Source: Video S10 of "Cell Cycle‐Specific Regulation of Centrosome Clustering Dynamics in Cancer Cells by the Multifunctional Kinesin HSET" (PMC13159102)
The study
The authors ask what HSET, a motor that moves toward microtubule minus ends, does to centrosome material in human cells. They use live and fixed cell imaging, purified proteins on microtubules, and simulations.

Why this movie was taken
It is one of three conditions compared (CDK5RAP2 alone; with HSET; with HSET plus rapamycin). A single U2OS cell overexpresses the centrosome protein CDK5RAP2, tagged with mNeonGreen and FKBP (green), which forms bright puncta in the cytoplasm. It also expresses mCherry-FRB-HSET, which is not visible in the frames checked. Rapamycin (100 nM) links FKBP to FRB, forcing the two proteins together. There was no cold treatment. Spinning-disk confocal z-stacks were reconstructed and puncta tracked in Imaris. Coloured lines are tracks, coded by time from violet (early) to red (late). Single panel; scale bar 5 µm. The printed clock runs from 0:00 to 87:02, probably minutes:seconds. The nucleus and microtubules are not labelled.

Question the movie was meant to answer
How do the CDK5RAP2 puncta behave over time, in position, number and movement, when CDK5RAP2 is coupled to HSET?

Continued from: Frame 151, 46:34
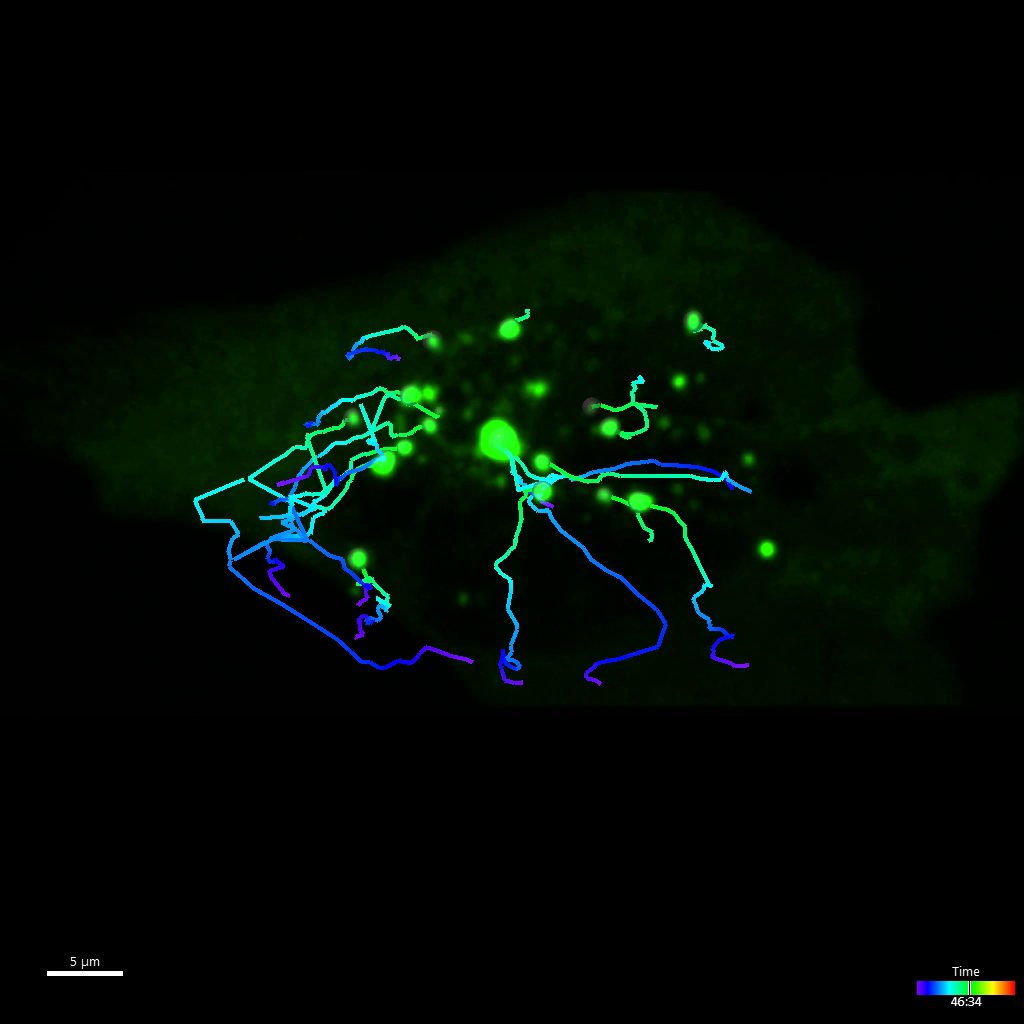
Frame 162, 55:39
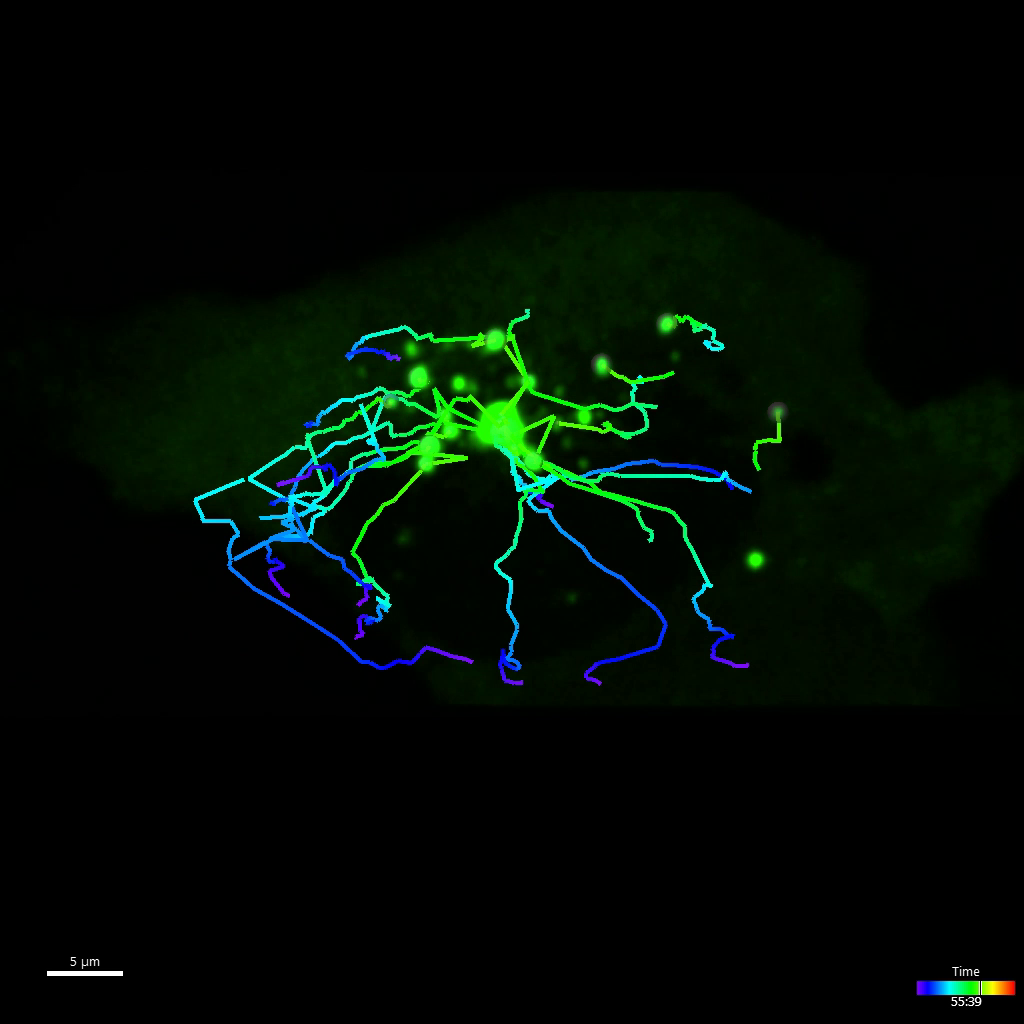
The hub takes in neighbouring CDK5RAP2 assemblies while its reach extends to new ones, each engaging at its own time. In this replay, the right-hand punctum docks by 48:13 and the lower one by 51:31. Overlapping with these dockings, the large lower-right punctum closes from about 10 to 7.4 µm by 48:13 (roughly 1.6 µm/min), then slows to under 1 µm/min and ends against the hub. That slowing could reflect drag or crowding at a congested array core.

The lower-left punctum, previously making no net gain, now travels about 8 µm at a steady 0.9 µm/min to touch the left oval, which itself advances 3 µm. A small upper-right punctum closes from 12.5 to 8 µm. Late microtubule engagement by linked HSET, or dynein, would explain both.

The inner upper-right punctum stalls until about 54 min, while a far-right one moves nearly 4 µm sideways and outward, so competing forces persist. Straight spokes and zigzags around the hub probably link different puncta rather than trace transport.

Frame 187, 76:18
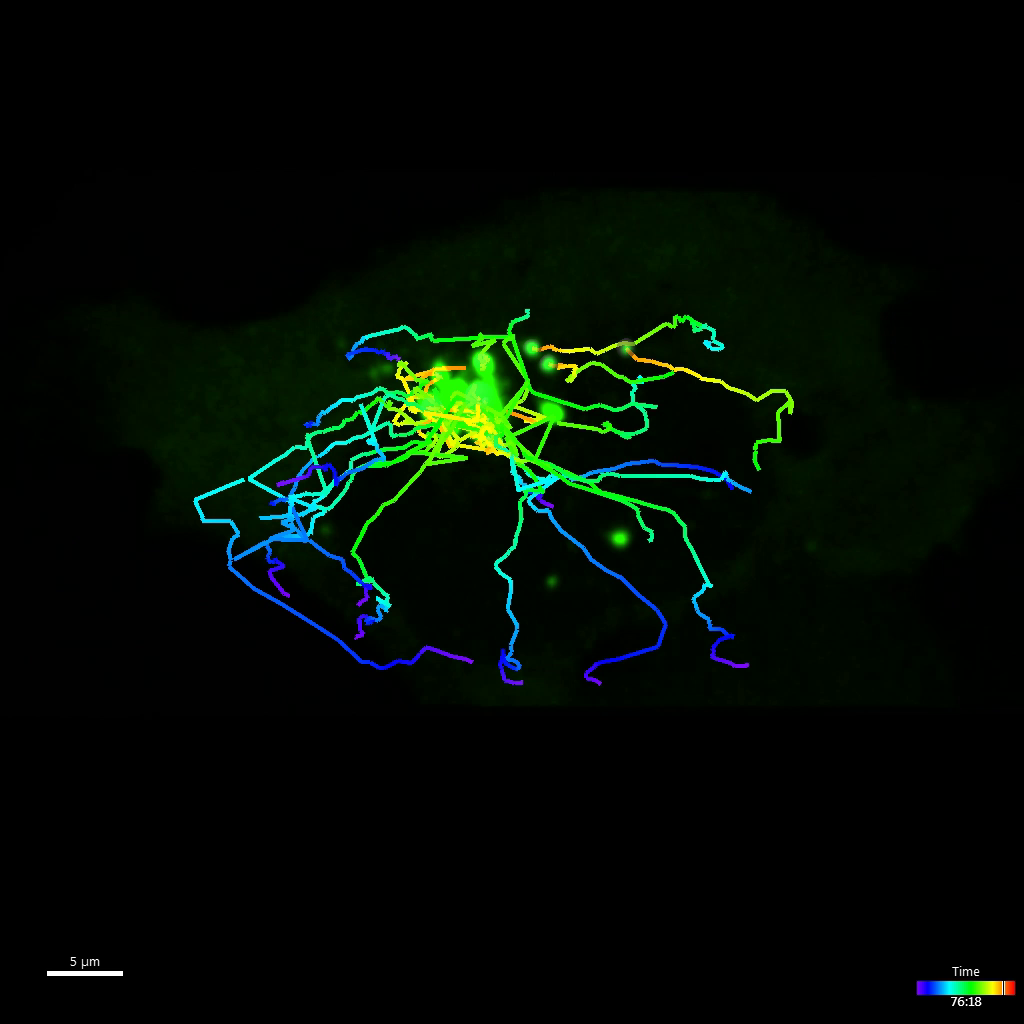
The CDK5RAP2 assemblies near the hub now collapse into one lobed mass, while the distant holdouts switch, one by one, from wandering to directed travel. The hub and left group close and become hard to separate, and the upper punctum stretches and docks by 76:18.

The outer upper-right punctum, previously making no net gain, moves about 6 µm by 66:23 at roughly 0.6 µm/min, then slows beside its inner neighbour; the two touch and part again. The far-right tracked punctum, which I saw moving outward, reverses near 59 min, covers about 11 µm at 0.7 µm/min and ends on the outer punctum's earlier path. A shared route suggests a common microtubule bundle, with linked HSET or dynein as motor. The bright untracked far-right punctum likewise accelerates after about 62 min.

The right-hand punctum retreats about 1 µm after 73 min, and a faint lower-left one moves outward, so capture stays incomplete. The tangle over the mass mostly reflects ambiguous tracking of crowded lobes, not vigorous internal motion.

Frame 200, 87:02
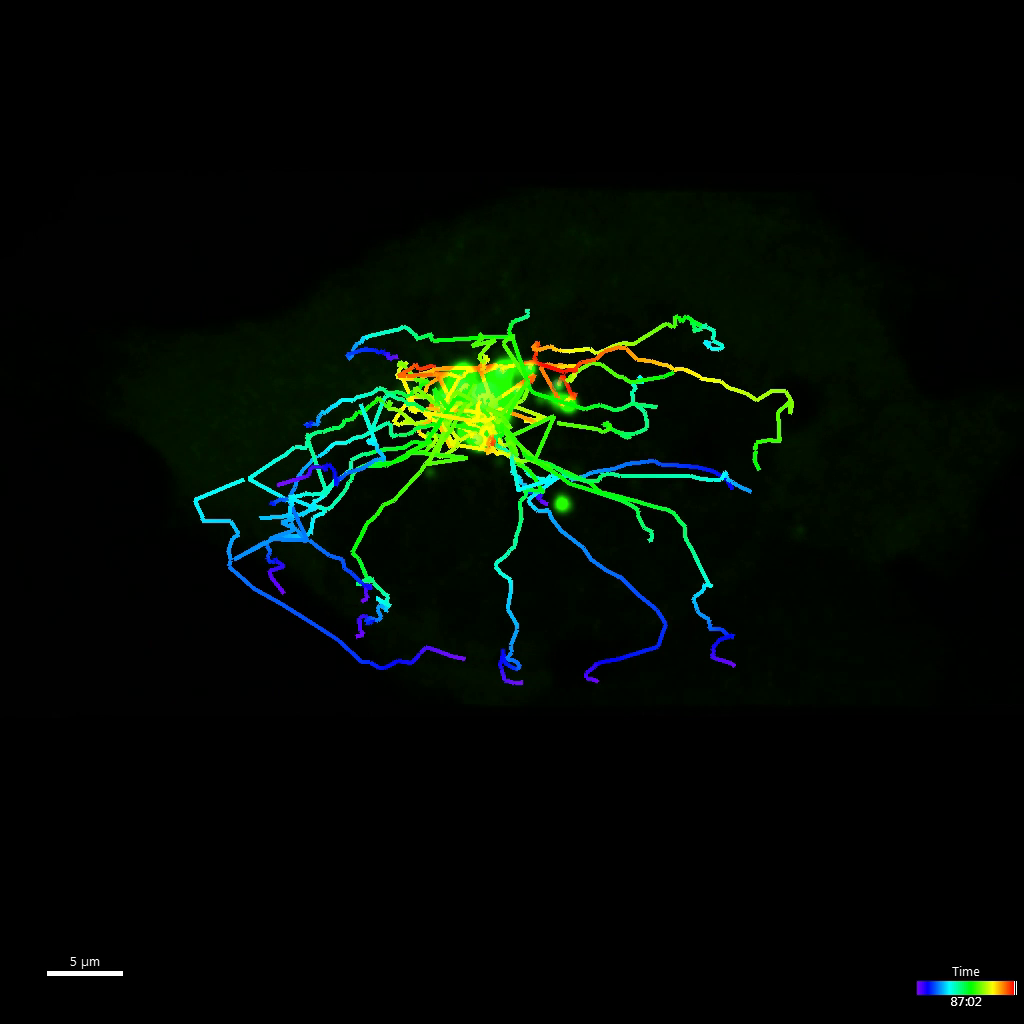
The last outlying CDK5RAP2 assemblies are being drawn in one at a time, completing the change from scattered puncta to one dominant lobed mass with a few satellites. In the upper pair, the inner punctum reaches the hub by about 85 min and the outer one touches its edge by 87:02. The bright untracked far-right punctum travels about 4 µm hubward at roughly 0.4 µm/min, taking in a faint punctum that runs to it from below the hub after 83 min. A faint lower-left one reverses and moves over 4 µm hubward.

The right-hand punctum's outward excursion could mean competing local attachment, but it moves nearly 2 µm between 76 and 82 min, just as the tracked far-right punctum approaches, and the two sit side by side by 85–87 min. Mutual attraction, perhaps through linked HSET crosslinking shared microtubules, would explain both.

Tracks now converge from nearly every direction on one juxtanuclear site, as minus-end transport predicts. With microtubules and HSET unseen, dynein's share remains unresolved.

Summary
Overexpressed CDK5RAP2 forms assemblies that probably organise microtubules, and rapamycin should load them with HSET, a minus-end-directed motor. At 0:00, about two dozen assemblies lie scattered, mostly around the probable nucleus. By about 20 min they gather at two centres, a hub over the nucleus and a left-hand group, and CDK5RAP2-positive threads radiate from the hub. Single assemblies wait or wander, then run inward, mostly at 0.5–2 µm/min. The hub takes up its first large neighbour by about 31–33 min, the right-hand and lower ones by about 48–52, and the large lower-right one by about 55. The left group collects its own cargo, then joins the hub by about 74–76 min. Late travellers start up to 19 µm away. By 86–87 min one lobed mass, about 6 µm across, sits near the nuclear rim with a few satellites. Motors pulling along shared microtubules would explain this, but neither HSET nor microtubules are seen.

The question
With CDK5RAP2 coupled to HSET, the puncta converge from nearly all sides, fall from about two dozen to one dominant mass with a few satellites, and move in long directed runs broken by pauses, reversals and outward excursions. Merging is stepwise: contact, docking, then slow and incomplete coalescence. The movie answers the behavioural question clearly: compare 0:00, 33:29 and 86:31 for position and number, and the tracks at 38:18 and 87:02 for movement. Exact counts and paths inside the mass are unreliable because crowded lobes confuse the tracking.

The two comparison cells behave differently. Here the spread of material around its centre falls from 15 to 2 µm and the largest body comes to hold 90% of the bright area. With HSET but no rapamycin (Video 9, about 86 min) the spread only falls from 15 to 12 µm, and with CDK5RAP2 alone (Video 8, about 55 min) it rises from 16 to 18 µm; both keep about 18 puncta, and no body dominates. Movement over about 10 min is also straighter here (net/path 0.58, against 0.33 and 0.25). Forced coupling to HSET is therefore the likely cause, with one cell per condition. Dynein, which binds CDK5RAP2 (PMC3714271), should be present in all three cells and evidently did not produce this collapse in the controls, but it could still help here. Gathering is not unique to coupling: in Video 7, after cold treatment and with no expressed HSET, CDK5RAP2 also collects into two large masses at microtubule foci.

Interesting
1. CDK5RAP2-positive threads radiate from the hub, clearest at about 20–40 min and hard to see after about 50. They are probably microtubules: in Video 7 CDK5RAP2 lies along labelled microtubules without expressed HSET, and its N-terminal region binds them in vitro (PMC4802056), so linked HSET need not be what puts it there. Why they fade is unknown: the array may reorganise or lose its coating. Test: co-image a microtubule dye here, and use motor-dead or non-binding HSET.

2. Assemblies engage at very different times: the far-right one stays put until about 61 min, and some satellites approach or take up each other rather than the hub. Capture may be limited by finding a microtubule, or by local asters competing. I am fairly sure of the timing, unsure of the cause. Test: track growing plus ends with EB3, measure HSET per punctum, cut links by laser, and inhibit dynein.

3. An early docked lobe smooths within roughly 10 minutes, yet the final mass stays lobed. The material may stiffen, or crosslinked microtubules may hold lobes apart; confidence is low to moderate, as saturation hides boundaries. The soluble pool also dims by about 40%, against about 10% in the two comparison cells, so uptake may add to bleaching if imaging was the same. Test: FRAP at early and late times, unsaturated imaging, nocodazole after clustering, and a bleaching control.

